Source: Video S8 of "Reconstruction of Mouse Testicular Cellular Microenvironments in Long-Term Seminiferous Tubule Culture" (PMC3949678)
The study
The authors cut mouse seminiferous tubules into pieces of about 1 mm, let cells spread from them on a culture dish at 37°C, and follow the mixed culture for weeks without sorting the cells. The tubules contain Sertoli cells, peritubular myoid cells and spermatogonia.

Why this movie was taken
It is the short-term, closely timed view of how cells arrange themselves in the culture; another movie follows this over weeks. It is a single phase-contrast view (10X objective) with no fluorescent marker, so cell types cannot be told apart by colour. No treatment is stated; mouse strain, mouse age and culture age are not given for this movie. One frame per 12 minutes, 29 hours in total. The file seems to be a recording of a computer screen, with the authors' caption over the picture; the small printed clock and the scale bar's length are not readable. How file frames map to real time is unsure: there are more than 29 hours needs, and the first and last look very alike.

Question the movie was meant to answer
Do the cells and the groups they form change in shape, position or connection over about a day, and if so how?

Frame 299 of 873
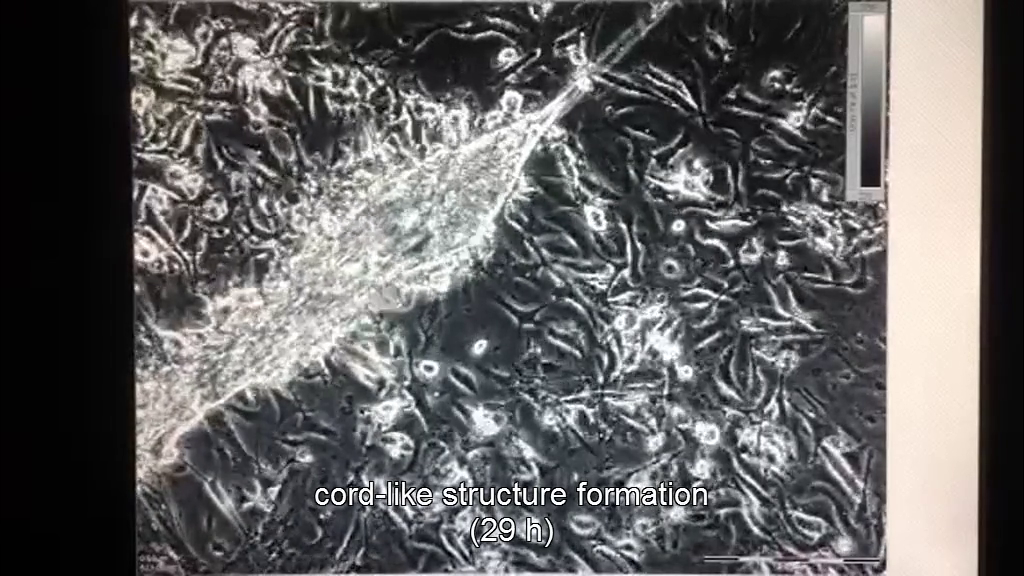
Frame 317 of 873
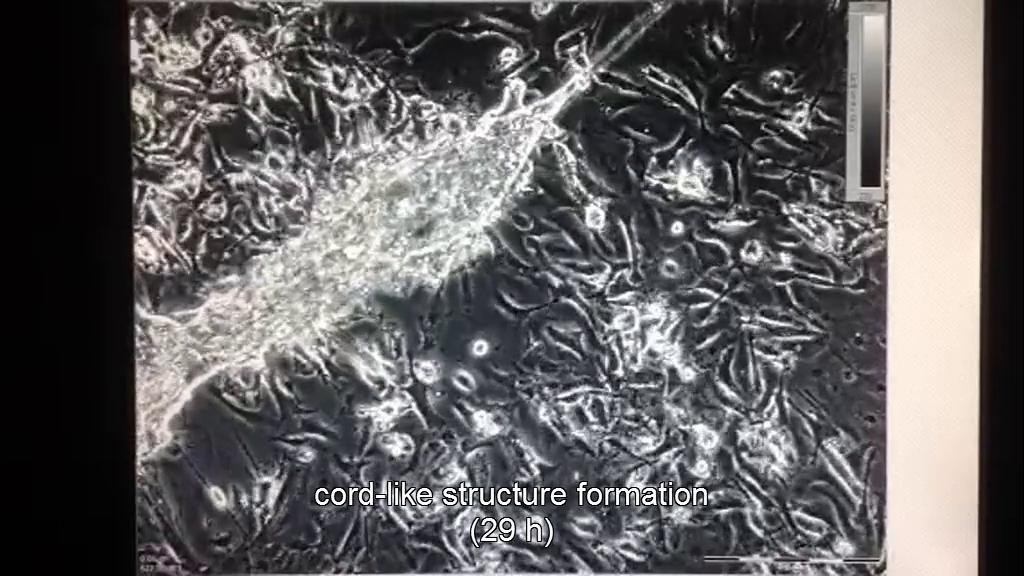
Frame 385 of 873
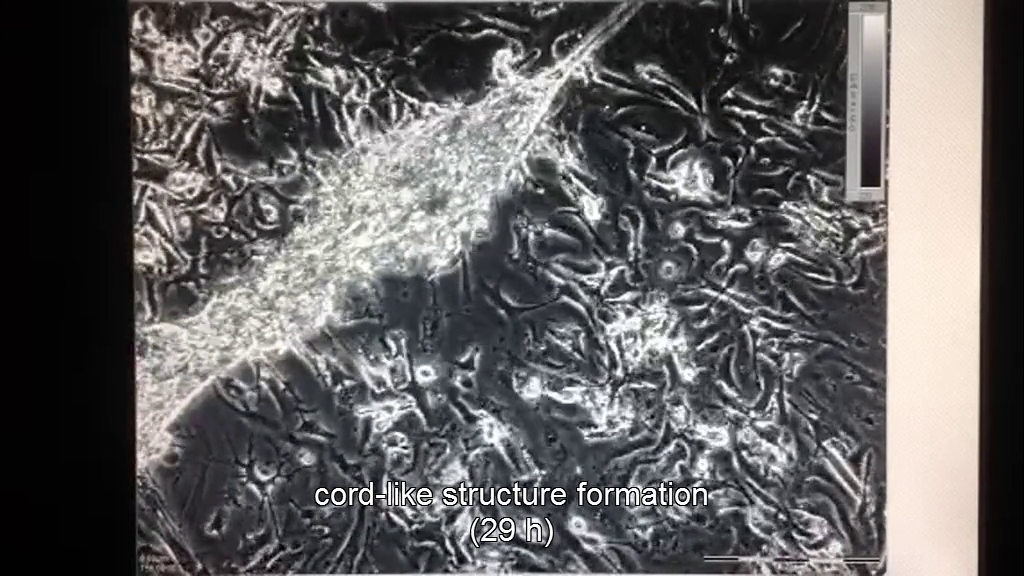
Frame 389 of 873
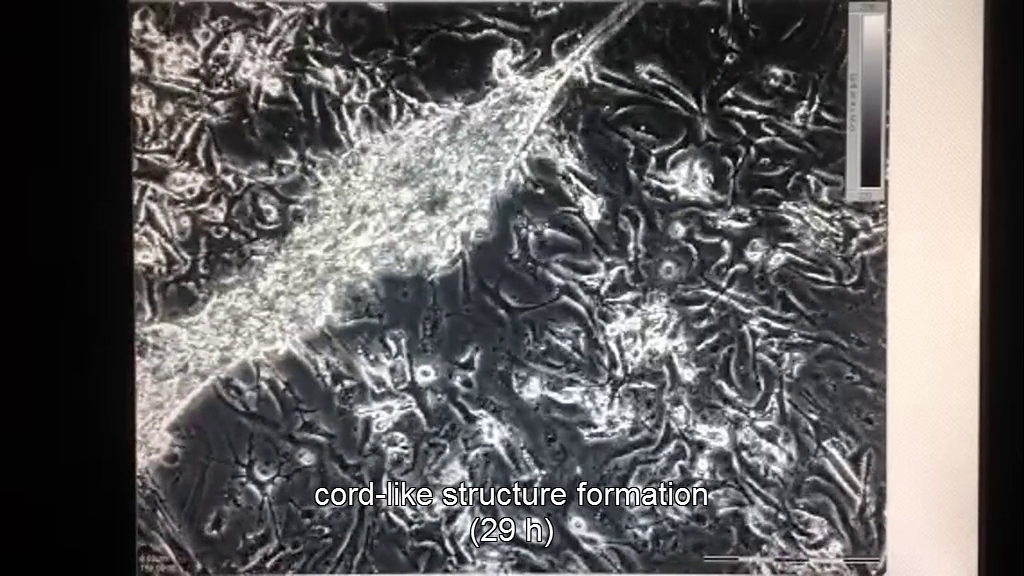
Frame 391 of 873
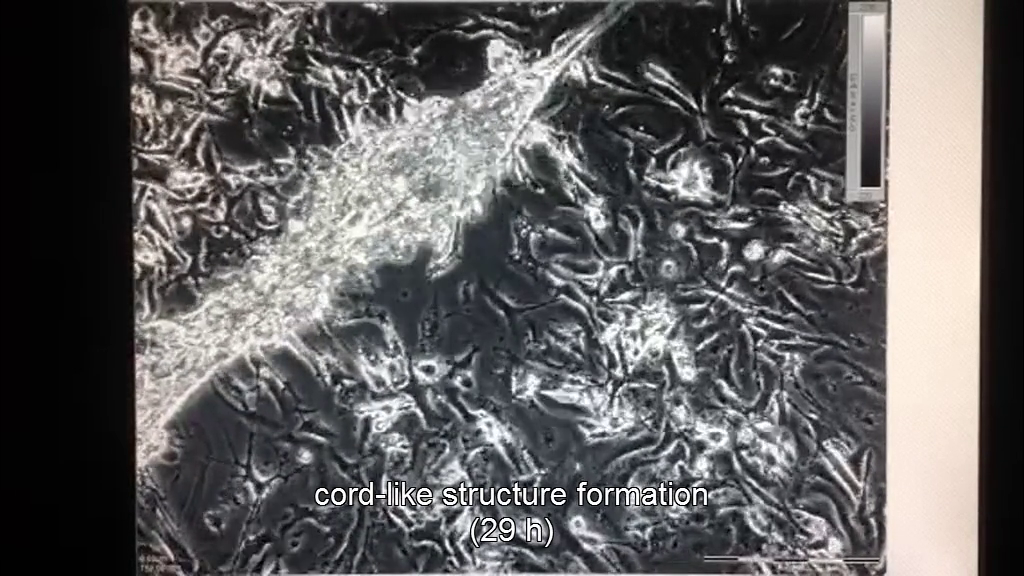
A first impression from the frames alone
The cord moves in abrupt sideways swings between long periods of slow drift, and the two ends swing at different times. Seen: the second-region end swings toward the upper side between frames 299 and 317. The strand end does so hours later, around frames 385-423, pivoting about the other end. The surrounding layer stays still and the recording steps run evenly. Inference: contractile tension builds smoothly while discrete adhesions hold it, then a group of adhesions fails (stick-slip). The ends slipping separately implies that each has its own holding points. Gradual condensation alone would not predict this.

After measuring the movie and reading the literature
Testis cord swings as one anchor lets go
In one film, a forming cord of mouse testis cells made two fast sideways swings, first of one end and 2.6 hours later mainly of the other; in the second swing the cord parted from a cell it was attached to and some fibres beyond moved the opposite way, as if a stretched side anchor had let go.

What could not be tested comes first. No film of this paper measures force or adhesion or blocks myosin during cord formation, and no other film opened combines a cord with fast sampling. Two swings of one cord are all there is, and the recoil test supports anchor release in one of the two.

The swings themselves are real. The recording resolves into 142 images, close to 29 h at 12 min each. The substrate barely moves and changes no more than usual at either swing, which argues against a stage shift or a skipped exposure. In swing A, file frames 301 to 305, the lower half of the cord moves 12-17 px in one interval, falling to about 1 px at the strand. Some lower windows matched poorly at that step. Swing B begins 2.6 h later and lasts about 48 min, frames 379-403. The gradient is reversed: the strand half moves most, and the lower-left end still moves about 11 px in all, so it is only a rough pivot. Six of 141 steps stand out as bursts, four of them in these swings.

Swing B carries the evidence on mechanism. Before it the strand is bent at a bright cell with fibres leading right; during it the strand parts from that cell and straightens. Fibres beyond move about 10 px away while the cord moves about 43 px the other way. Of 48 neighbouring windows 19% show this opposite motion, against 0-2% in 13 control periods. This fits release of a stretched anchor. Several results weaken it: the median neighbour did not move, the region was chosen after the tracks were seen, one fibre moved late, and a round cell moved away while still attached to the cord. No build-up is visible beforehand.

For swing A, cleared ground and thin trailing fibres suggest the same, but neighbours on the grid did not recoil beyond control scatter, and on average moved toward the cord. A contraction pulse remains a fair rival there. 'Stick-slip' is more than two unlike swings can show, and whether dish adhesions or cell-cell contacts failed is untested.

The source says that networks tear and regrow and that cords form by compaction; the passages and figures 2, 6 and 8 do not describe the swings. Rat testis cultures form cords by contraction and later lose attachment (PMC3610873), and smooth muscle sheets tear and recoil over minutes (PMC10008632). What is left as new is narrow: one testis cord swinging end by end, with an anchor seen to part in one swing.

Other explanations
1. Skipped exposures or an edited recording: substrate change is normal at both swings and display spacing is even. 0.02.
2. Stage shift, plate knock or medium change: substrate fixed, the two gradients are opposite, and in B some fibres move the other way. 0.05 as a trigger.
3. Active contraction pulse from the upper side without rupture: does not predict the strand parting from its anchor cell or opposite recoil in B; fits A about as well as release does. B 0.15, A 0.35.
4. Gradual condensation alone: does not give 9-14 px steps over a background of about 1 px, though condensation goes on alongside. 0.03.
5. Within release: cell-cell parting versus loss of dish adhesion. The visible parting in B is between strand and anchor cell, favouring cell-cell (about 0.6); untested.

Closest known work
Nearest, opened in passages: PMC3610873, rat testicular cells. Contractions at the edges of cell-free zones join clusters into cords, which later lose connection to the wells. Same: contraction-driven cord and loss of attachment. Left as new: fast swings of one end and then the other, with an anchor parting and opposite recoil in one swing.
PMC10008632, opened in passages: smooth muscle sheets. Contractility opens holes, recoil follows an exponential with a stretching time of about 500 s, part of the aggregate tears off, blebbistatin slows it. Same mechanics, with a mechanism test that is missing here; differs in cell type and shape (round clusters).
PMC7265505, opened in passages: human testicular cells aggregate, compact and coalesce by motions; no swings in those passages.
PMC3949678, opened: the source. Searches gave nothing closer; PMC5708723 seen as abstract only.

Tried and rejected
Phase-correlation boxes: the lower-middle one was locked by the caption, replaced by caption-free block matching. Dense flow computed, not used. Flank edges by threshold failed, so no width change is reported. Net share of travel not claimed: fixed-window sums mix reverse drift, and lower-end windows dropped out at step 49. One lower-flank cell track lost its template (score 0.38) and is not used. S2: large steps mix with mismatches at tearing edges, and only 101 of about 135 expected images were separated, so no burst statistic. Recoil grid at A: unsupportive and noisy. Clock unreadable.

